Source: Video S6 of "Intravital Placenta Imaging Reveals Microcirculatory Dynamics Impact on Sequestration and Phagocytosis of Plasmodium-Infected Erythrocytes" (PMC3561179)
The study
The authors surgically expose the placenta of living, anaesthetised pregnant mice infected with Plasmodium berghei ANKA and film the labyrinth by two-photon microscopy, to examine maternal blood flow and how infected erythrocytes behave there.

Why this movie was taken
To view infected erythrocytes and labelled maternal blood together. A BALB/c female mated to a CFP-expressing C57Bl/6 male was infected at gestational day 13 and imaged at day 18. Blue: CFP, fetal-derived placental tissue (fetal erythrocytes are CFP-negative). Green: GFP parasites, marking infected erythrocytes. Red: injected Dextran-Rhodamine, maternal blood fluid; unlabelled blood cells appear dark within it. One panel, single focal plane; acquisition 1.8 s per frame. The printed clock runs 0.00 to 1.59 min (apparently decimal minutes). Scale bar 30 µm. White arrows carry the authors' labels 'low flow' and 'high flow'; black arrows and an arrowhead point out infected erythrocytes; FC is a fetal capillary. The tissue may drift.

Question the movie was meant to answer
How do infected erythrocytes behave over time in maternal blood spaces with different flow?

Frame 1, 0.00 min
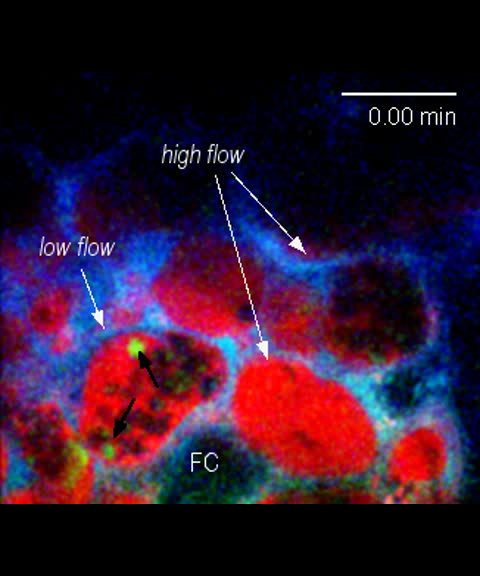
In the mouse labyrinth, maternal blood runs through sinusoids lined by fetal trophoblast rather than maternal endothelium, and fetal blood flows in capillaries just across that thin barrier, where gases and nutrients are exchanged. Here CFP marks the fetal-derived walls and Dextran-Rhodamine marks maternal plasma. The dextran fills the maternal spaces but is largely absent from the fetal capillary (FC), so the barrier is holding back this tracer.

Malaria brings infected erythrocytes into direct contact with trophoblast. They could be carried through, linger where flow is slow, or adhere to the wall, and the movie tests which of these happens in neighbouring spaces with different flow.

In the low-flow space, individual blood cells are resolved as dark gaps in the plasma, with a dense group crowding one end. Two GFP-positive infected erythrocytes lie near its margin, one bright and one dimmer. The adjacent high-flow space looks almost uniformly dextran-filled with a few dark streaks, probably because cells cross too fast to be resolved during the scan, although fewer cells could look similar. The other labelled high-flow space is darker, perhaps from packed cells or weaker signal. One frame cannot separate attachment from slow passage; what matters next is whether the infected cells hold position relative to the wall while neighbours move.

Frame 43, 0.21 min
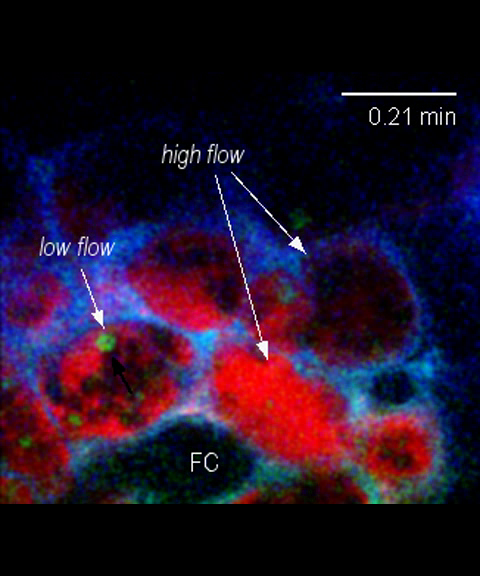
In the low-flow space, infected erythrocytes stay put while blood keeps moving next door. Over about 9 s the bright GFP-positive cell keeps its place beside the trophoblast wall, and the dimmer second one stays against the opposite margin. Many uninfected cells around them barely rearrange either, so sluggish flow alone could explain their staying. Adhesion is possible but not shown. In the adjacent high-flow space, dark streaks change between 1.8 s acquisitions and none persists, which supports cells being swept through faster than the scan can follow. Across the septum bordering the low-flow space, a GFP smear at 0.00 is gone by 0.03, so infected cells pass there too.

By 0.21 min the tissue has shifted and the section has probably changed depth, since wall outlines and the fetal capillary change shape together. The greater crowding of dark cells therefore need not mean that blood accumulated. The bright infected cell is still beside the same wall, now dimmer and ring-like, probably because it is cut at another level. The second infected cell has faded into the CFP-positive wall at 0.18, and a different GFP spot comes up several µm further into the lumen. Both are faintly visible at 0.18, so this is probably a separate infected cell at the new depth.

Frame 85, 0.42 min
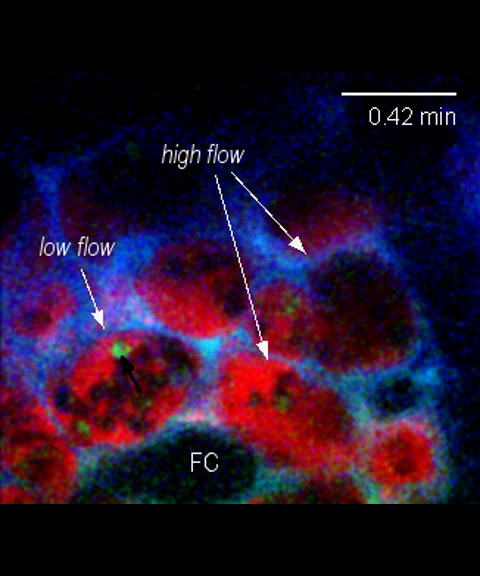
Infected erythrocytes now show two behaviours: holding place and passing through. In the low-flow space, the bright GFP-positive cell stays beside the same trophoblast wall for another 12 s or so. The dimmer GFP-positive cell that came up by 0.21 holds too, but its centre lies about 5 µm from the trophoblast of the opposite margin with a layer of plasma between. In this section, at least, it stays without touching the wall, which points to sluggish flow or crowded neighbours. Dark neighbours shift only modestly, so the bright cell's holding could have the same cause or could be adhesion.

In a small round maternal space nearby, a brightly GFP-positive cell appears at 0.30 min, lingers through 0.36 and is absent by 0.39. It probably moved on, though it may have left the focal plane.

The central high-flow space is no longer uniformly plasma-filled. One part darkens from 0.24 min, then separate dark cells appear, and a bright GFP-positive cell beside the wall at 0.36 is gone from that spot by 0.39, with only a dimmer GFP spot deeper in the lumen at 0.42. Resolved cells suggest that flow here slows at times, perhaps as cells cluster, so "high flow" need not mean constant speed.

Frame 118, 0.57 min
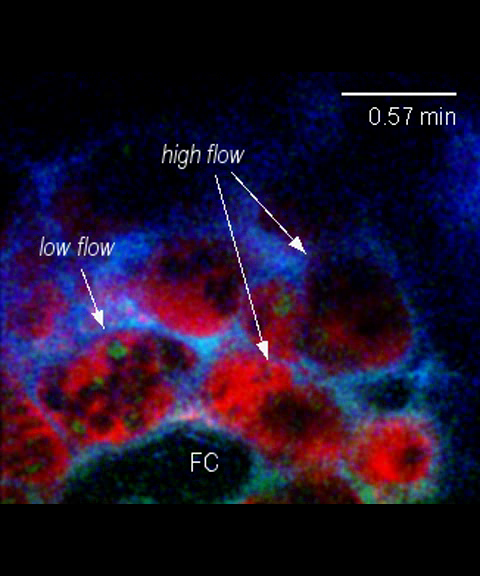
In both low and high flow, some infected erythrocytes now hold their place. In the low-flow space, the bright GFP-positive cell stays beside its trophoblast wall and the dimmer one stays in the lumen, a few µm off the opposite margin, for another 9 s as the tissue drifts. The brighter one turns dimmer and ring-like again, probably because it is cut at another level. Their uninfected neighbours still barely rearrange, so poor flow alone could explain this.

A dim GFP-positive cell in the side pocket that seems to open into the darker high-flow space is more telling. It stays put throughout while the dextran pattern next to it shifts. That favours adhesion, although the pocket may be sheltered from the stream.

In the central high-flow space, the cells resolved at 0.42 are gone by 0.45. Brief GFP spots at 0.48 and 0.51 and dark cells at 0.54 do not persist. One end stays dark and blurred without resolvable cells, probably a cell-rich stream whose members are replaced too fast to resolve, although a depth shift could contribute.

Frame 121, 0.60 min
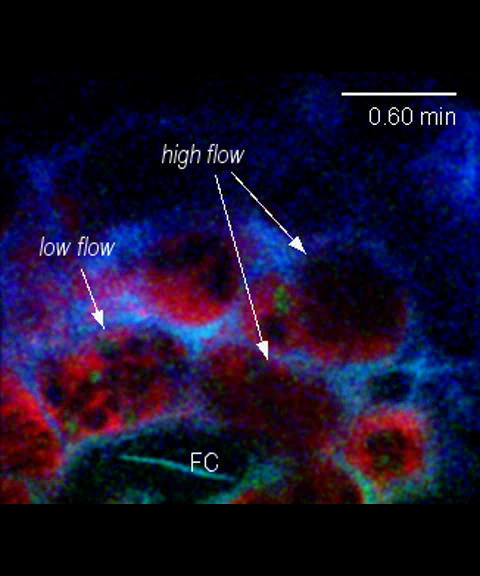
Blood in the central high-flow space turns over within one 1.8 s acquisition, while the infected cell in the side pocket holds on. The plasma-rich part of that lumen gives way to an even, dim haze with no resolvable cells, probably a dense stream of erythrocytes displacing dextran and moving too fast to resolve. Dextran stays bright in nearby spaces, so the tracer has not faded overall. A thin CFP-positive strand, probably a fold of fetal wall, now shows clearly inside the fetal capillary, so a depth shift may contribute.

The pocket's GFP-positive cell keeps its place as a dark, uninfected cell appears beside it. If that cell flowed in, the pocket is not stagnant, which modestly strengthens the case for adhesion.

In the low-flow space, the brighter infected cell at the margin has almost faded, while the dark cells and plasma patches largely keep their arrangement. It has probably slipped out of the plane rather than detached.

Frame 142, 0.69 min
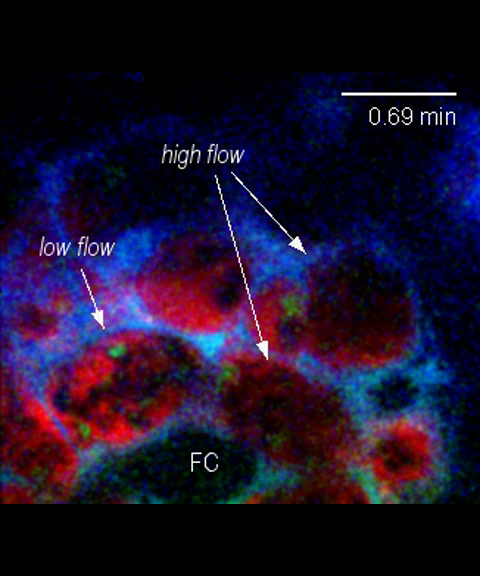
Infected erythrocytes keep passing through the faster spaces while the same few hold their places. The brighter marginal cell in the low-flow space is back beside the same trophoblast wall from 0.63, just as the strand inside the fetal capillary fades, so it had left the focal plane rather than detached. The dimmer infected cell near the opposite margin also stays, still set off from the trophoblast by plasma. The surrounding plasma patches and dark cells shift only slightly, so slow flow could hold both.

In the darker high-flow space, diffuse GFP spots appear at 0.66 and are gone by 0.69, while the pocket's infected cell stays. Infected cells thus travel in the stream it borders, although its shelter is untested. A bright infected cell also visits the small round space at 0.63 only.

In the central high-flow lumen, a GFP spot appears at 0.63, lies nearer the wall at 0.66 and against it at 0.69. This could be one cell drifting to the wall at about 3-4 µm/s, or successive cells; arrest is not shown.

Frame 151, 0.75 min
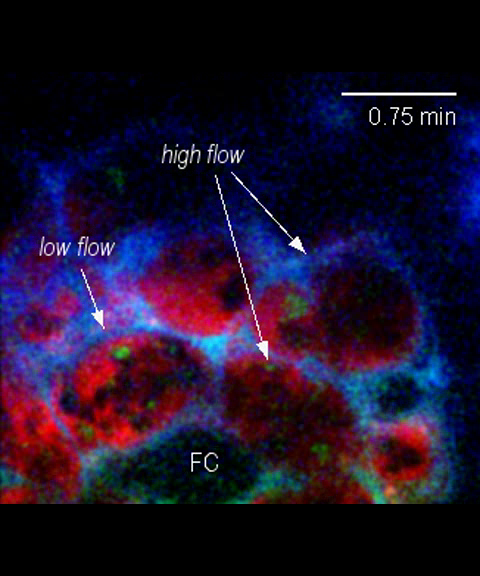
Infected erythrocytes in the central high-flow space are held only briefly. At the wall spot reached at 0.69, GFP is still present but dimmer at 0.72 and is gone by 0.75, so the cell there paused for about 2-4 s or was tilting out of view, unless a second one replaced it. Another GFP spot near a different stretch of wall at 0.72 has also left that place by 0.75, when a spot appears deeper downfield in the lumen. Touching the wall in this stream slowed at most a few cells and did not arrest them.

The low-flow space shows the opposite. Its bright cell stays beside the same wall, and the dimmer cell near the opposite margin holds its place while fading, and the plasma patches and dark cells keep their arrangement. Across a thin CFP-positive septum, the neighbouring maternal space becomes more plasma-rich, so stasis is local. A small GFP spot sharpens among the packed cells, probably a further infected cell coming into focus, held away from the wall by crowding rather than trophoblast adhesion.

The pocket's infected cell still holds, with a dark cell now persisting beside it, so shelter remains a real alternative there.

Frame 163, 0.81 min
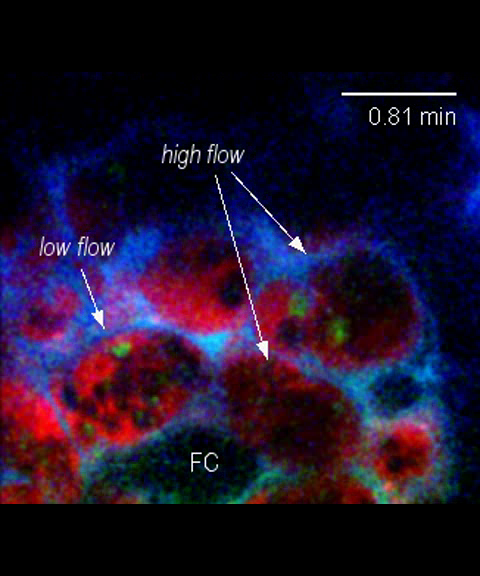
Infected erythrocytes still pass through the spaces bordering the low-flow one, while those inside it stay put. Across the thin CFP-positive septum, two GFP-positive spots appear at 0.78 min and are gone by 0.81, when the part of that space beside the septum is richer in plasma. Blood there exchanges within seconds. On the other side, the bright marginal cell and the dimmer cell near the opposite margin keep their places and the dark cells and plasma patches keep their pattern. The small GFP spot among the packed cells also persists, dimmer by 0.81, which fits an infected cell trapped among neighbours.

In the darker high-flow space, a bright infected cell appears at 0.81 on the side facing the pocket, about 12 µm from the pocket's long-held cell. It is resolved rather than smeared, so it may be moving slowly at the edge of the stream, but one acquisition cannot show arrest. The pocket's dark cell also remains, so shelter still competes with adhesion.

In the central high-flow lumen, the deep GFP spot seen at 0.75 is gone by 0.78, consistent with continued passage.

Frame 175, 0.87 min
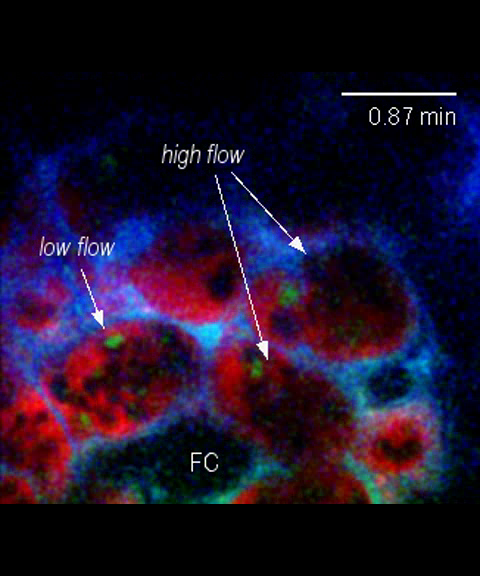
Proximity to the pocket does not by itself hold infected erythrocytes. The bright GFP-positive cell seen near its mouth at 0.81 is gone by 0.84, so it was probably carried on, while its long-held neighbour stays inside. This contrast fits either adhesion or shelter: the pocket's dark cell also persists, so uninfected cells can stay there too.

In the central high-flow space, plasma refills the end nearest the low-flow space by 0.84. A faint GFP spot appears there near the wall and is clearer at 0.87, beside resolved dark cells. This is either one infected cell lingering at the slower edge of the stream or two passing in turn; two acquisitions cannot show arrest.

In the low-flow space, the bright marginal cell and the dimmer one near the opposite margin move only with the tissue. The crowded cells shift modestly and the small GFP spot among them fades, perhaps as the section changes depth. Across the septum, dark cells replace much of the plasma beside it by 0.84, so blood still exchanges there.

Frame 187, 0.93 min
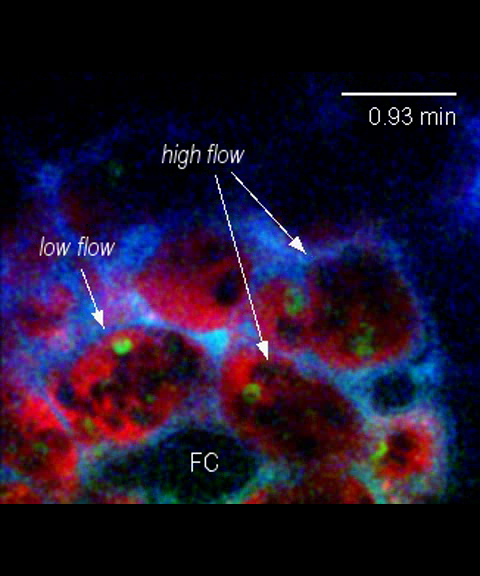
Infected erythrocytes can slow down even in the central high-flow space. The GFP-positive cell at its plasma-rich end lies roughly 6 µm farther along by 0.90 min, then stays nearly in place relative to the wall through 0.93, when it looks ring-like. This is probably one cell lingering in a slower edge zone while cells deeper in the lumen remain poorly resolved. A quick replacement is possible, and two matching positions do not establish adhesion.

Infected cells still arrive elsewhere. At 0.93, GFP appears near the far wall of the darker high-flow space, beside the wall of the small round space and across the low-flow septum. The round space's dark core had largely given way to plasma at 0.90 before dark cells returned, so blood there is exchanging.

The pocket's infected cell, the low-flow bright cell and the dimmer one near the opposite margin hold their places. A small GFP spot is again clear among the packed low-flow cells, probably the same trapped infected cell, supporting a focus change over its departure.

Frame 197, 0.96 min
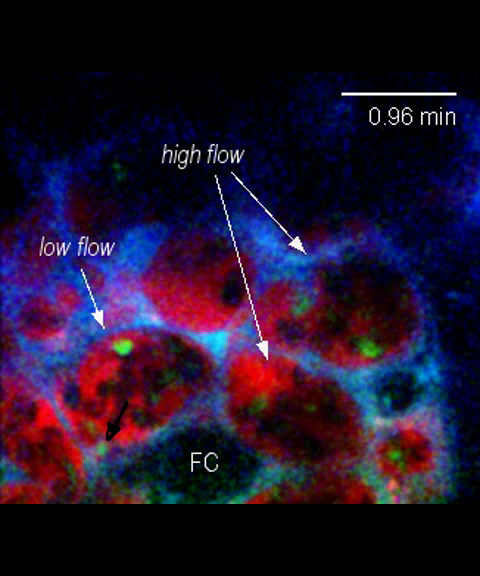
The second low-flow infected erythrocyte comes back into view at its old wall position. The authors' arrow marks a small GFP spot in or against the CFP-positive wall, within a few µm of where the second cell lay from 0.00 to 0.15 when measured from the bright cell. The dimmer cell followed from 0.21 is still visible in the same acquisition, about 5 µm further into the lumen, so these are two different infected cells. The arrowed one probably left the plane rather than the wall, although it was unseen for more than 40 s and replacement cannot be excluded. It could be wedged, attached or being taken up: trophoblast can engulf infected erythrocytes (PMC4077027), but this section cannot distinguish these.

In the faster spaces, infected cells near walls differ. Against the far wall of the darker high-flow space, GFP becomes brighter and more compact about 2 µm along, probably one cell slowing at the stream's edge. In the small round space, GFP leaves the wall and appears about 3 µm into the lumen, so contact there looks transient, if it is the same cell.

In the central high-flow space, plasma replaces dark cells at one end. The lingering infected cell's ring gives way to a dimmer patch near the same place, so it may be leaving or tilting out of focus. The pocket's cell dims but stays, and GFP across the septum becomes faint.

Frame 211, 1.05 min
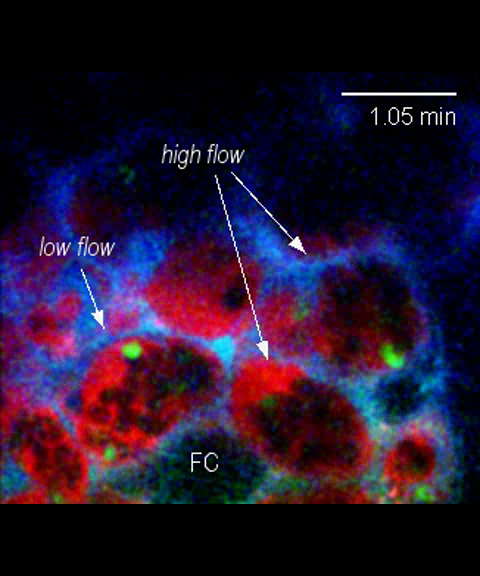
An infected erythrocyte is now lingering at the wall of a high-flow space and creeping along it. In the darker space, the GFP-positive cell at the far wall stays beside the trophoblast from 0.93 to 1.05 min (about 7 s), advancing about 6 µm in one direction while the dark, cell-rich lumen beside it keeps changing. At just under 1 µm/s this is far slower than the stream, which replaces cells between acquisitions. Its signal becomes two-lobed from 1.02, perhaps two touching infected cells or one tilting. Weak tethering with rolling, or a slow near-wall layer, could each explain it; firm arrest would not.

Elsewhere infected cells pass on. Across the low-flow septum, a bright GFP spot appears at 1.02 only, and the small round space loses its infected cell by 1.05. The central lumen's lingering cell is reduced to a dim patch.

In the low-flow space, the bright marginal cell and the arrowed second cell hold on. By 1.05 the second cell borders dextran-filled plasma, favouring a cell at the luminal surface over uptake into trophoblast, though crowded neighbours could be trapping it. The dimmer cell that lay further into the lumen fades as the section changes.

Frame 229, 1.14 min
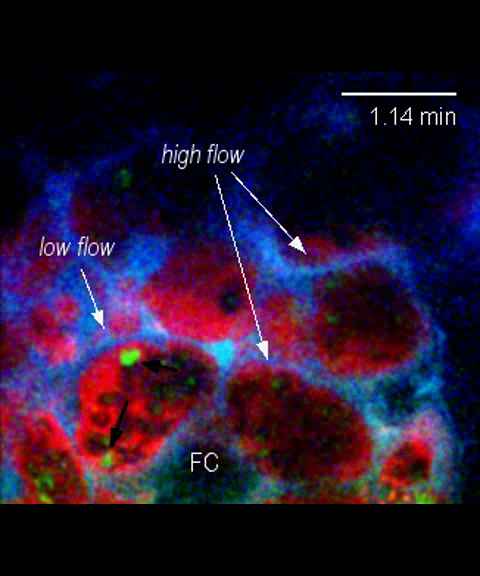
Wall contact in the high-flow space proves temporary. The two-lobed GFP-positive cell or pair that lingered at the far wall of the darker space for about 7 s is gone by 1.08 min, within one acquisition. The low-flow infected cells remain visible, so it was probably released into the stream, though a local focus change is possible. Weak tethering or a slow near-wall layer fits better than firm adhesion. Another infected cell appears deeper in that lumen at 1.11 only.

In the central high-flow space, a dim, cell-rich stream replaces the plasma-rich end by 1.08. Two infected cells appear within it and are gone by 1.11, consistent with rapid passage.

In the low-flow space, the two arrowed infected cells keep their places at opposite margins. Uninfected neighbours stay as well: the same ring-shaped dark cell lies about 9 µm from the second infected cell in each acquisition from 1.05 to 1.14. Plasma looks broader by 1.14, but it widens gradually as the section moves, so slow flow holds uninfected and infected cells alike here and adhesion gains no support. The pocket's infected cell fades by 1.14. It was also not seen at 0.00, when the walls had a similar outline, so it has probably left the plane.

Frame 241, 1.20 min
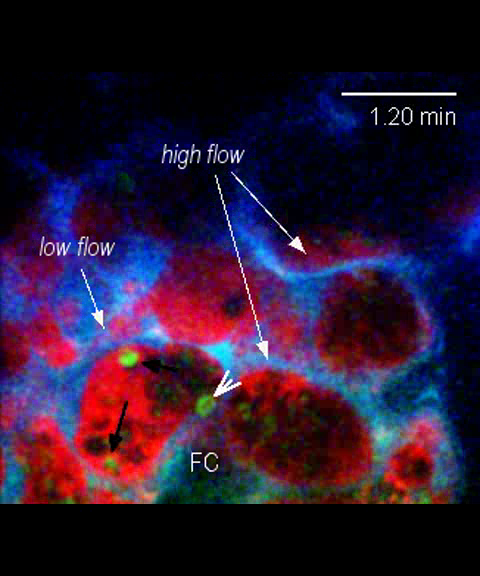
An infected erythrocyte now occupies the partition between the low-flow and central high-flow spaces, perhaps using a small passage between them. The GFP-positive cell marked by the authors' arrowhead appears at 1.17 min beside the high-flow lumen, above the fetal capillary. By 1.20 GFP lies about 3-4 µm nearer the low-flow lumen and is ring-like, which fits one cell squeezing slowly through. The CFP-positive wall looks thin here, but an opening is not resolved, and the section shifts in the same acquisition; a cell clinging to the wall and tilted by that shift could look similar.

In the low-flow space, plasma fills more of the section, yet both marginal infected cells hold their places. The space and the fetal capillary change outline at the same moment, and dark cells beside the second infected cell remain, so this is probably a new level of the same nearly static blood rather than cells draining away. It does not separate adhesion from stasis.

The high-flow spaces still exchange blood: an infected cell appears in the darker one at 1.17 only, while plasma and resolved dark cells return to one edge of the central lumen.

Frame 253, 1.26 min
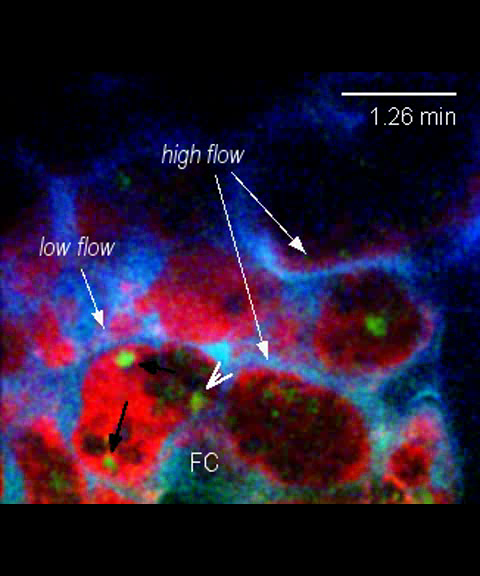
The infected erythrocyte in the partition has edged further toward the low-flow lumen, which fits slow passage through a narrow connection between maternal spaces. The arrowheaded GFP-positive cell loses its ring, looks narrower at 1.23 min, and by 1.26 lies at the low-flow edge, about 1 µm further along once tissue drift is allowed for. Continued movement in one direction makes a cell tilting in place less likely. The erythrocyte may be deforming as it squeezes through, although no opening is resolved and a changing section could still mimic the narrowing.

In the central high-flow space, a bright infected cell appears near the far wall at 1.23 only, while the plasma-rich edge shrinks. In the darker high-flow space, faint GFP spots near the walls at 1.23 give way to a compact one in mid-lumen at 1.26. Both fit continuing transit.

The low-flow marginal pair still holds. Its dark clusters and broad plasma area now change little, so slow flow remains an alternative to adhesion.

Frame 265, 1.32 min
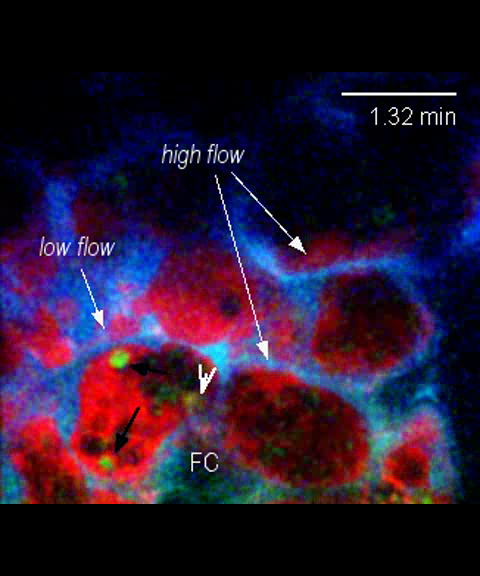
The infected erythrocyte in the partition advances once more and then stalls or slips from view. By 1.29 min the arrowheaded GFP-positive cell lies about 2 µm nearer the low-flow lumen, beside the packed dark cells there, and its signal weakens. By 1.32 it is only a faint patch, with no clear further advance once tissue drift is allowed for. Probably it is being slowed by those crowded cells, or is turning or leaving the plane. Entry into the lumen is not resolved, so passage through a narrow connection remains plausible but unproven.

The high-flow spaces still clear infected cells. The compact one in the darker space is gone by 1.29, and a GFP spot near the central lumen's wall at 1.29 is gone by 1.32, as plasma broadens along the opposite edge. Across the septum, dark patches and plasma are rearranged at each acquisition, so blood keeps exchanging there too.

The low-flow marginal pair moves only with the tissue. So does a dark, GFP-negative cell touching the second infected cell, which has kept that place since 1.14, about 11 s. Holding position in this space therefore does not require infection.

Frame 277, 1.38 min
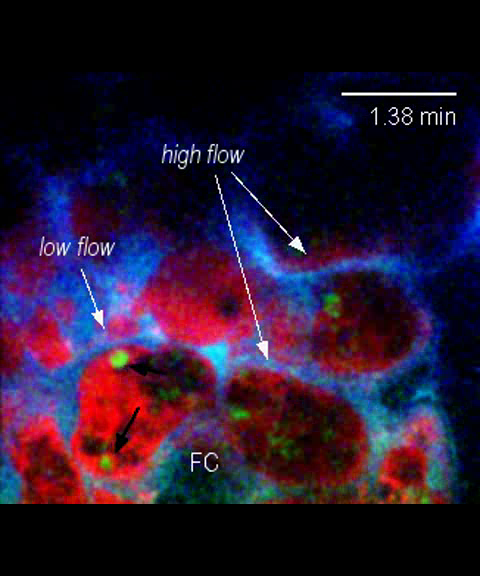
The infected erythrocyte in the partition drops out of view with its passage unresolved. Its GFP is only a faint patch at the low-flow edge at 1.35 min and is not distinct by 1.38, and no new bright cell appears in the low-flow lumen. It may have turned, left the plane or merged with the crowded cells there. By 1.38 a compact infected cell lies near the same partition on the high-flow side, about 12 µm away, more likely a new arrival than the first cell backing out.

The high-flow spaces keep exchanging cells. In the darker one, GFP lies near the far wall at 1.35 and the opposite wall at 1.38, either one cell crossing at roughly 9 µm/s or two in turn. In the central lumen, the broad plasma edge narrows to a rim and dim GFP spots change. Across the septum, a bright, elongated GFP signal lies along the far wall at 1.35 and is gone by 1.38, so an infected cell passed there within seconds.

The low-flow marginal pair holds, and so does the dark, uninfected cell beside the second one, now for about 14 s. That is twice as long as the earlier lingering infected cell at the high-flow wall, so duration alone cannot indicate parasite-mediated adhesion.

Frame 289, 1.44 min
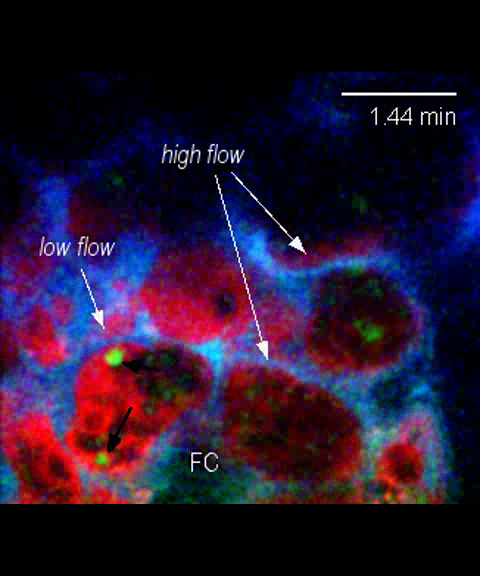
Uninfected cells come back into focus in the low-flow plasma where they had been before, while the two infected erythrocytes hold at opposite margins. Faint dark cells sharpen between 1.41 and 1.44 min in plasma that had looked nearly clear. The clearest, ring-shaped one lies about 9 µm from the second infected cell, within about 2 µm of where a similar cell was seen at 1.14. The section is probably returning toward that level and showing the same cells, so this blood is close to stagnant and the infected pair's holding needs no adhesion. The large dark cluster also barely rearranges.

In the central high-flow space, the compact infected cell near the partition is gone by 1.41, so it was not held there. A GFP spot then lies about 15 µm away near another wall and is gone by 1.44, consistent with passage of one cell or two in turn. The darker space loses its wall-side GFP by 1.41, and another infected cell appears in mid-lumen at 1.44, with a fainter spot near the wall.

Across the septum, the dark patches differ again at 1.41 and 1.44, so the stasis remains confined to the low-flow space.

